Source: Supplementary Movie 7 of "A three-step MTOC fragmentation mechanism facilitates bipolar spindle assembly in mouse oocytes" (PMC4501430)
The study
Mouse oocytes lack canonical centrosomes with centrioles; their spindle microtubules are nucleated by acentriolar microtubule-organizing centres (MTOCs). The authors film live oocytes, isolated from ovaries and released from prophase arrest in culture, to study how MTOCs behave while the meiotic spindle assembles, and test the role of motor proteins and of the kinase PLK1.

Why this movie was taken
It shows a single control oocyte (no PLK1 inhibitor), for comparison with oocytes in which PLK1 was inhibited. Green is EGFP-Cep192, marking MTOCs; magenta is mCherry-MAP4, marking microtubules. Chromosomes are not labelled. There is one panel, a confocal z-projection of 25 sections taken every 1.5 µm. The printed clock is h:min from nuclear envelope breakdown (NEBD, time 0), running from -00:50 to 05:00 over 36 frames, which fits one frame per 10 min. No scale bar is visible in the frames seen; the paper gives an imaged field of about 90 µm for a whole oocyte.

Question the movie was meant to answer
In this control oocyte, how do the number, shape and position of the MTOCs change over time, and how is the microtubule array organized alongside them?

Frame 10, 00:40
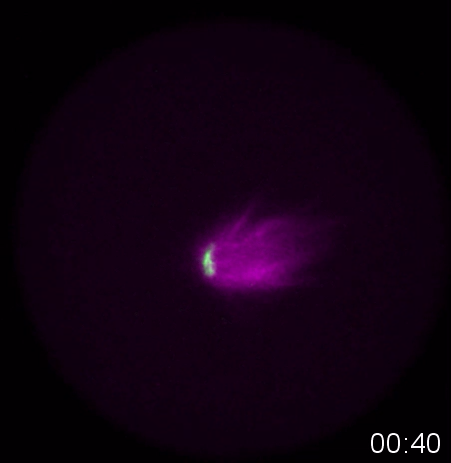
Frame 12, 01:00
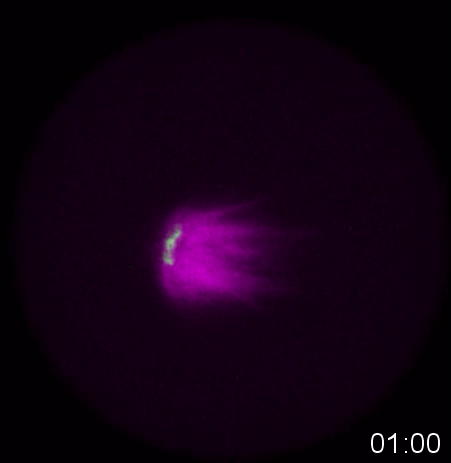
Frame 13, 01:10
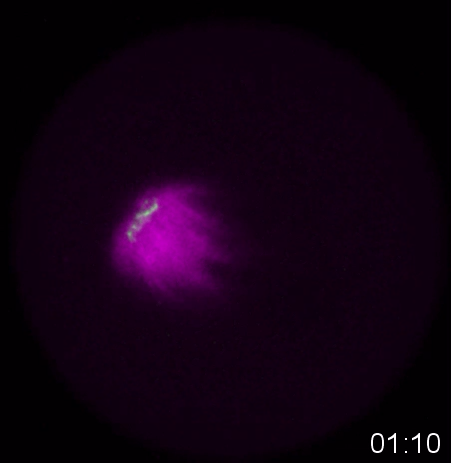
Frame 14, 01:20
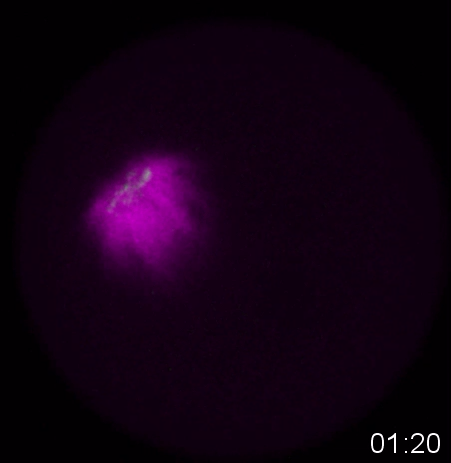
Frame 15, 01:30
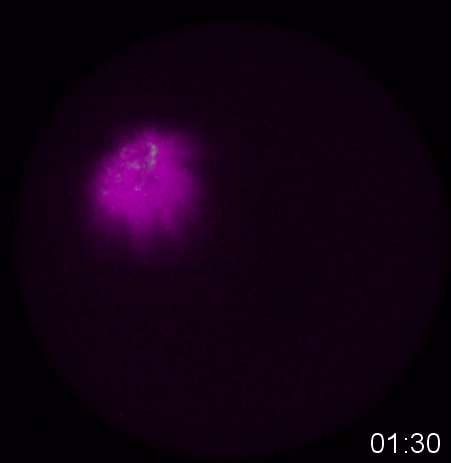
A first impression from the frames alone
The one-ended array travels along its own polarity axis and keeps that alignment through a turn of about 90-120 degrees. Seen: from 00:20 the MTOC plate leads and the MAP4 fibres trail. Around 01:00-01:40 the path bends from crossing the cell, to heading for the cortex, to running along it. The MTOC-bearing face and the trailing fringe turn with it, so the MTOC side stays roughly in front. Steps are about 8 µm per 10 min at 01:00-01:20 and fall to 3-4 µm by 01:50, as the MTOC fragments and fibres appear on its leading face. Inference: a passive load carried by streaming need not keep its axis aligned with the path, so the array may propel itself, by pulling on the MTOC side or pushing on the fibre side, and lose its drive once it becomes symmetric. The cortex could deflect it into the turn. Established: late migration of a bipolar spindle is actin-dependent, but this travel occurs hours earlier, in an apolar array.

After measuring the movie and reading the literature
One-ended spindles travel pole-first and steer
In all three mouse egg cells examined whose early spindle had only one pole, the structure travelled with that pole roughly in front, through a large turn in two of them; what drives it, and whether its one-endedness is the cause, were not tested.

First, what was not tested: nothing here measures force. No flow near the array was tracked, and no movie removes actin, dynein or microtubules during travel. The claim is therefore about a movement pattern in three oocytes, two of them drug-treated.

Mouse oocytes normally break their MTOCs up and build a symmetric microtubule ball. In this rare control oocyte the MTOC stays as one plate past nuclear envelope breakdown, giving a transient one-ended spindle, as the authors say. The first reader saw that the array travels plate-first. It does: 9 of 9 steps lie within 28° of its axis, mean cosine 0.96, while the axis turns 137°. The result holds with four ways of outlining the array. The fibres already pointed backwards before steady travel began.

It repeats in both other one-ended arrays. In Movie 5 a PLK1-inhibited monopole goes to the cortex, is turned, and loops round the cell, 19 of 20 steps within 45°. In Movie 6 it is 18 of 23; this does not beat the circular-shift null, there is a 40 min lapse, and alignment ends after frame 32. The control panel of Movie 5, with no single pole, moves a net 1.3 µm and is aligned in only 3 of 16 steps.

Turning of the whole oocyte would mimic the result, but a dark landmark stays put in Movies 6 and 7, though it is faint in Movie 7.

Three measurements go against self-propulsion. Speed does not increase with asymmetry in any movie (rho -0.47, -0.60, 0.04). The main array later regains an axis length of 4.4-5.0 µm without comparable travel. In Movie 5 the axis follows the path with a lag of about one frame or more, as a cortex-deflected or dragged, comet-like body would. So the reader's 'loses its drive once symmetric' is a coincidence in time, not a shown cause. An active, array-local force remains the best single explanation, at about even odds; a passive comet is the main rival.

The nearest paper opened, PMC6959240, shows pole-first migration of the later bipolar spindle by actin pushing from behind. That could act here early. What is left as new is early pole-first travel of a one-ended array (3 of 3) with large steered turns (2 of 3). The source paper describes the monopole but not its travel; Fig. 5 and Supplementary Figs 6, 7, 11 and 12 are close crops that hide it. My searches of open papers found no report; paywalled work was not covered.

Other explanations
(1) Passive comet: another force moves the array and drag combs fibres behind the dense MTOC head. For: the Movie 5 axis lags its path. Against: fibres pointed backwards before travel; no such lag in main (0.95 and 0.94 at the two step ends). About 30%, and compatible with the favoured one.
(2) Local cytoplasmic streaming. For: not measured near the array. Against: landmarks stay put; carrying alone does not set orientation. About 12%.
(3) Rigid rotation of the oocyte. Against: landmarks do not rotate, and the array changes its radius. <5%; out-of-plane rotation less well tested.
(4) Centroid shift by microtubule growth. Against: MTOC and MAP4 travel tens of µm together. <3%.
Within active transport: pushing at the rear versus pulling at the front cannot be separated; length-dependent dynein pulling would be expected to move it towards the long fibres, opposite to what is seen (inference).

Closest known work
Nearest: PMC6959240 (opened, passages): the bipolar MI spindle of mouse oocytes moves with a leading pole by formin-2 actin pushing on mitochondria behind; optogenetics tests whether the more-nucleating side trails. Same: persistent pole-first movement. Left as new: a one-ended array, within an hour of NEBD, keeping its pole near the front through a 137-205° turn (2 of 3 arrays).
PMC4319955 (opened, passages): PLK1-inhibited mouse oocytes; no pole-first travel in the passages read.
PMC5051731 (opened, passages): inward movement of separate small MTOC asters; different object and direction.
PMC7759381, PMC8077531: abstracts only; aster co-movement in frog extract, actin cage in MI spindle migration.
PMC4501430 (source, opened): monopole reported, travel not.

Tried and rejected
Stage drift. In-plane rotation. Wide-window landmark tracker failed by jumping to the halo and was replaced. Fixed-heading null. Threshold dependence (then an indexing error; rerun). 'Speed falls because asymmetry falls': rejected within the travel window, rho -0.47, -0.60, 0.04. 'Axis always leads path': rejected, Movie 5 lags. Using the pole's own steps gives weaker alignment in main, 0.77-0.81, since the plate also shifts round the array. Permutation p for the Movie 5 control is 0.025 despite cosine 0.30 and almost no net motion, so permutation p alone is not a strict test here. Movies 1 and 2: no microtubules.

